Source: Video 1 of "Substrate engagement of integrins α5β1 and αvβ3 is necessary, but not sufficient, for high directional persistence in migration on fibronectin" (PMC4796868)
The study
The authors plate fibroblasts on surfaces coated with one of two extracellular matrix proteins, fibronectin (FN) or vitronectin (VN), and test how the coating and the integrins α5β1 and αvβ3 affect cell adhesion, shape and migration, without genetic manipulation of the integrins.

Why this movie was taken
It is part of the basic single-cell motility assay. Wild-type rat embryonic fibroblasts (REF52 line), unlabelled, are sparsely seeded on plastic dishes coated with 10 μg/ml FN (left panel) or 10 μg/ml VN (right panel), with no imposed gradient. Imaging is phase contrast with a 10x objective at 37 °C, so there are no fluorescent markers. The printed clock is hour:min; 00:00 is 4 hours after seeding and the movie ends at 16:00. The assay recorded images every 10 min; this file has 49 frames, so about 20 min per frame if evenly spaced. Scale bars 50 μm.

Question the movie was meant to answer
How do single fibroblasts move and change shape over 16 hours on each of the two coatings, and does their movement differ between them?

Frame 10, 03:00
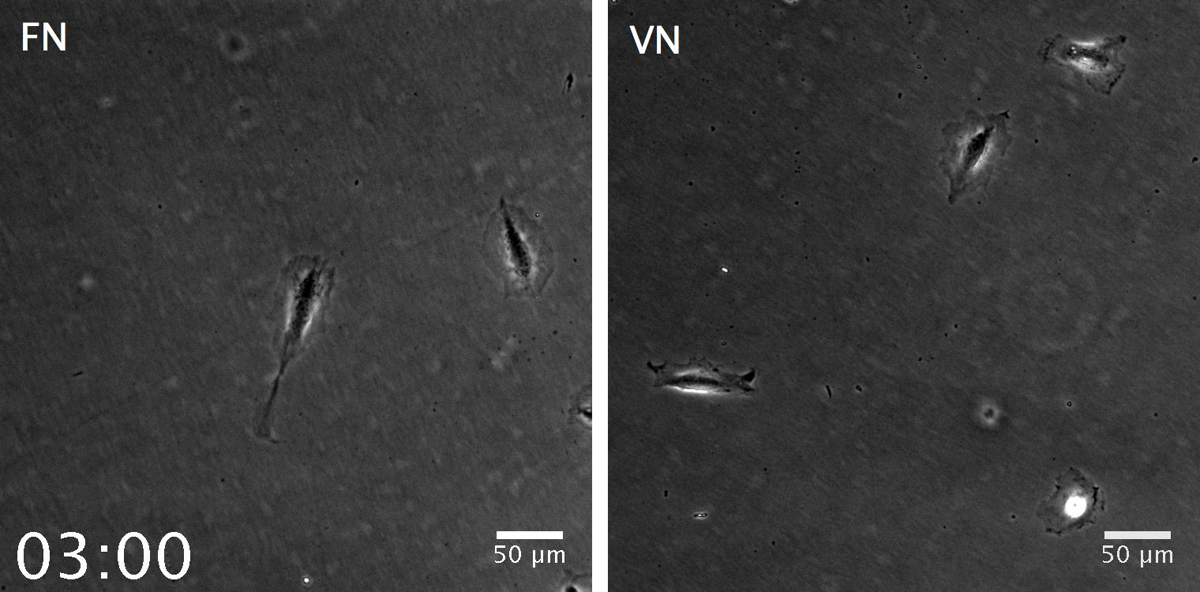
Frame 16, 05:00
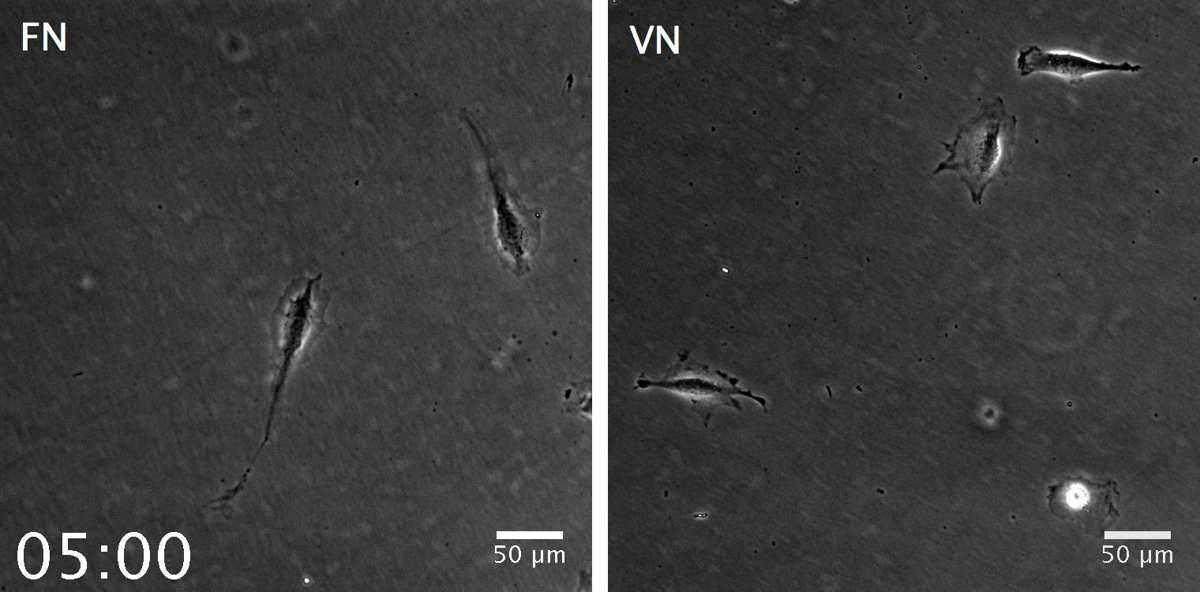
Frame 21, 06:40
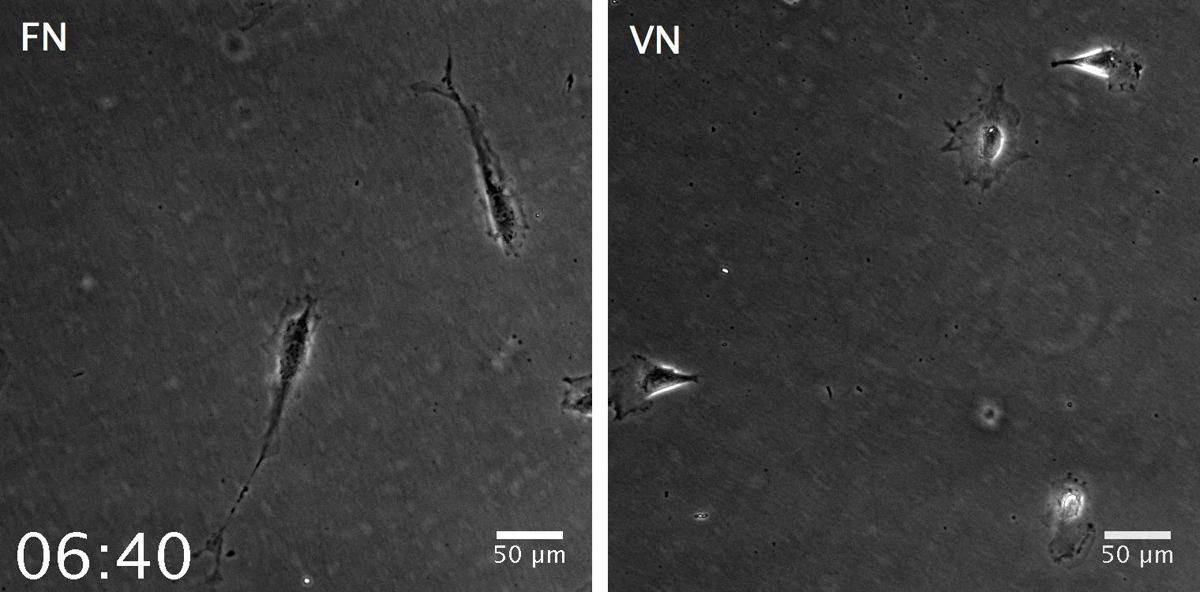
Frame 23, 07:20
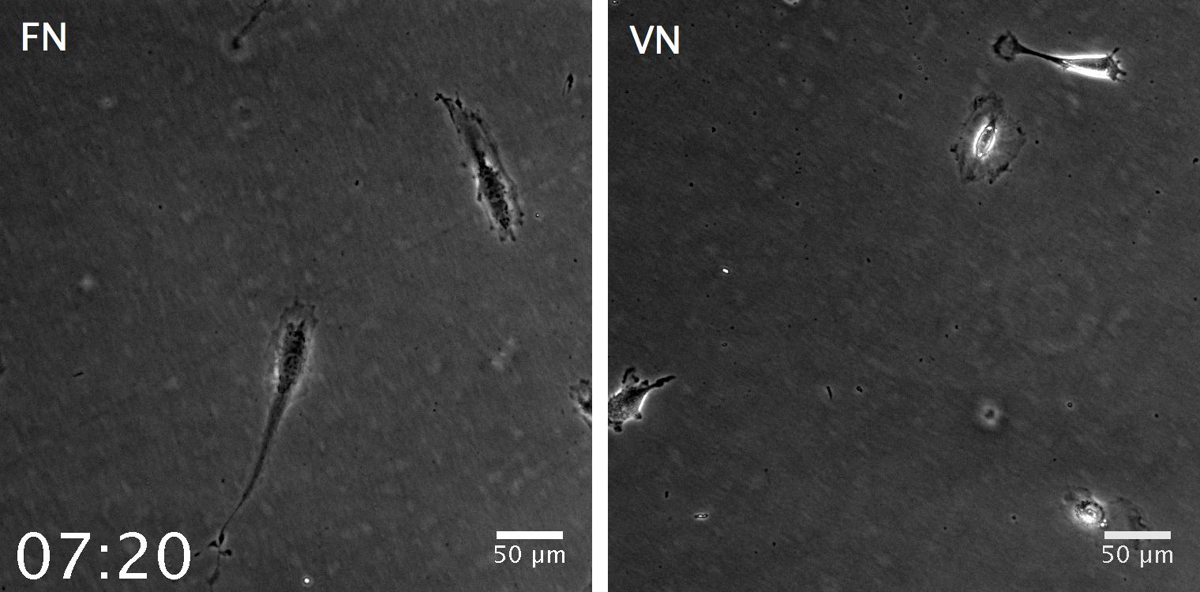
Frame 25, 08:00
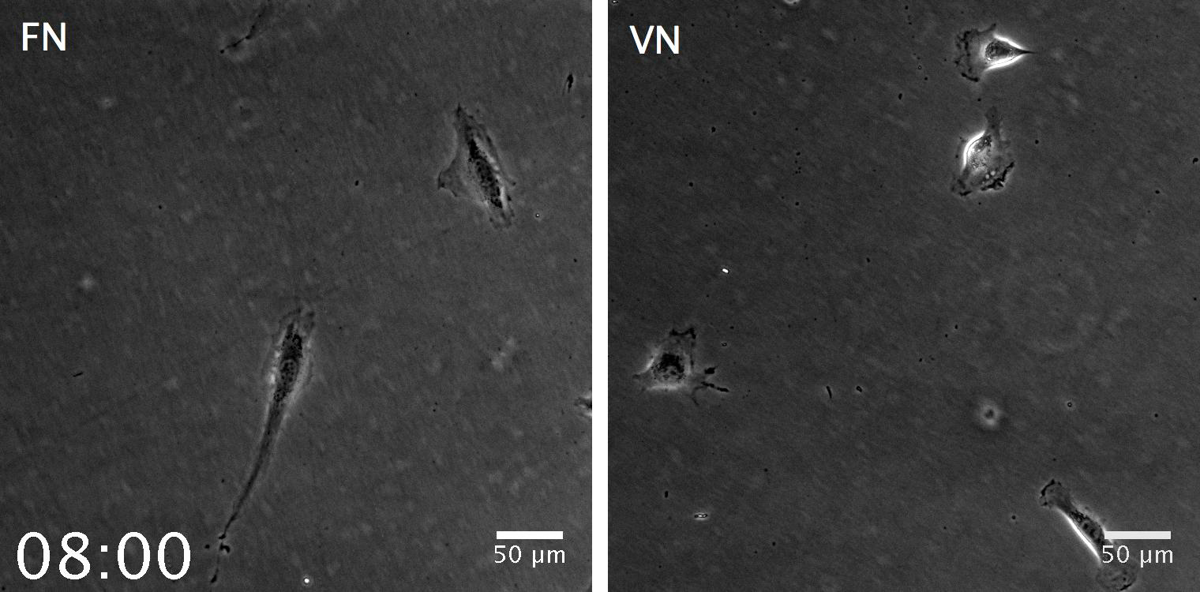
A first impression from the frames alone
Two forms of crawling: narrow process first on FN, broad ruffled front first on VN. Seen: FN cells generally send a slender process ahead and the body follows along it (central cell, right-hand cell at 03:20-06:40 and 08:20-10:00, right-edge cell after 12:00, uppermost cell after 12:20). The central cell even keeps broad thin lamella around and behind its body while creeping toward a thin knobbed tip. VN cells move more often behind a wide ruffled margin with a thin tail (left at 12:40-13:00, lower right at 09:00, upper right at 13:40). This nearly inverts front and rear shape. Inference: persistence on FN might come from confining protrusion to one tip, whereas a wide VN front has corners that can split into rivals. Shape alone would therefore misidentify the front on FN. The background does not state this difference in leading-edge geometry.

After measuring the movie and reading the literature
On fibronectin, fibroblasts follow a long, narrow arm
On fibronectin, all four tracked fibroblasts moved mostly towards a long arm, and in three of the four that arm was narrower than the cell's back end, whereas four fibroblasts on vitronectin showed no consistent front shape, so the proposed "broad front first on vitronectin" rule does not hold.

Two tests went against the reader. Fibroblasts on vitronectin do not lead with a broad front more often than chance, and front width does not predict turning.

Fibroblasts are usually drawn with a broad front and a thin tail. The reader saw the reverse on fibronectin and the textbook shape on vitronectin. I outlined four cells on each coating, tracked the body, and compared what lay ahead of and behind the next hour's displacement. The field is stable.

On fibronectin the longer arm lay ahead in 78 of 88 windows, and the front was narrower in 63 of 88. By cell, all four led with the long arm and three of four with the narrow end; the right-edge cell was narrow in front in 1 of 10 windows and trailed a thread-like tail. The result survives changes of threshold, window and cut-off. One fibronectin cell in Video 4 has the same shape in 9 of 9 frames measured, with the mask often touching the frame edge.

On vitronectin the front was longer in 61 and narrower in 58 of 125 windows. A short wide front occurred in 38 and a long narrow one in 32; one cell was narrow-fronted in 11 of 14. The cited broad fronts are real but not a rule. Body wobble may blur this.

Front width seemed related to turning on fibronectin (rho 0.38), but this fell to 0.03 in 18 non-overlapping windows after cleaning. With four cells a weak effect could be missed, and cause cannot be tested here.

One cell adds a detail. From frame 33 to 49 its tip made no net advance while its body moved about 34 um and its rear 27 um towards it. This is one cell; the mechanism is untested.

The paper already reports large probing protrusions and kept direction in this movie, polarized protrusions in about 60% of fibronectin cells and none on vitronectin, and confined against peripheral lamellipodia. Its stills show such arms and it plots their length. It says they are neither sufficient nor necessary for long-term direction, as does its follow-up on correlation. I opened all seven main figures and Figs S2 and S3, and found no front-versus-rear width. A thin, tip-anchored pseudopod pulling a large body is known in lamellipodium-deficient fibroblasts.

What remains new is small: a width inversion in three of four cells and one stalled tip. Measuring the authors' 140 fibronectin and 80 vitronectin cells would decide whether it is general.

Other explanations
(1) Two opposite crawling forms, narrow-first on FN and broad-first on VN: FN half holds in 3 of 4 cells; VN half contradicted (shorter-and-wider front in 38 of 125, longer-and-narrower in 32). About 5%.
(2) Narrow front causes persistence: the needed test, front width predicting turning within a coating, came out negative (rho 0.03, n=18; VN 0.14, n=24), but is weakly powered with 4 cells each. A causal test (altering front width) cannot be run on these movies. The follow-up paper says polarized protrusions do not correlate with persistence. About 5%.
(3) Artefact: halo or body wobble. FN stable across thresholds and cut-offs. VN null may be partly wobble, which the authors note for VN nuclei, though it holds for displacements >20 um (41 windows). Below 5% for FN, about 15% for VN.
(4) Selected field: one field per coating chosen by the authors; cannot be excluded, limits generality.

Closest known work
Nearest: PMC4796868 (source, opened): same cells and coatings, one confined protrusion on FN, peripheral on VN. Left as new: only front versus rear width relative to actual displacement, in 4+4 cells, and one stalled-tip cell.
PMC5473823 (opened in passages): follow-up, same REF assay; 'elongated protrusive regions'; no correlation with persistence.
PMC7407199 (opened in passages): Nckap1-null fibroblasts extend a single thin pseudopod, anchored at the tip, pulling the large body along. Same geometry and pulling; differs as a lamellipodium-deficient mutant, more prevalent on collagen.
PMC4179493 (opened in passages): active Rac1 confined to a dominant protrusion supports persistence in cell-derived matrix and on FN stripes; differs by genetic manipulation and imposed tracks.
PMC7463699 (opened in passages): Rat2 fibroblasts with broad front and tail-like rear, the opposite shape.
PMC10881163 (opened in passages): narrow trailing edge of fibroblasts as the standard picture.
PMC6481732: search hit, not opened.

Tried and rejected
Median-subtracted segmentation left a ghost of the central FN cell; texture only was used. Automatic tracking swapped two VN cells; hand-guided positions replaced it. Correlation of FN front width with turning dropped after cleaning. Restricting VN to large moves did not rescue a broad-front rule. Path-based directionality not used (one exceeded 1). The frame 43 tip outlier in the masks was a segmentation break; re-measured in a check.

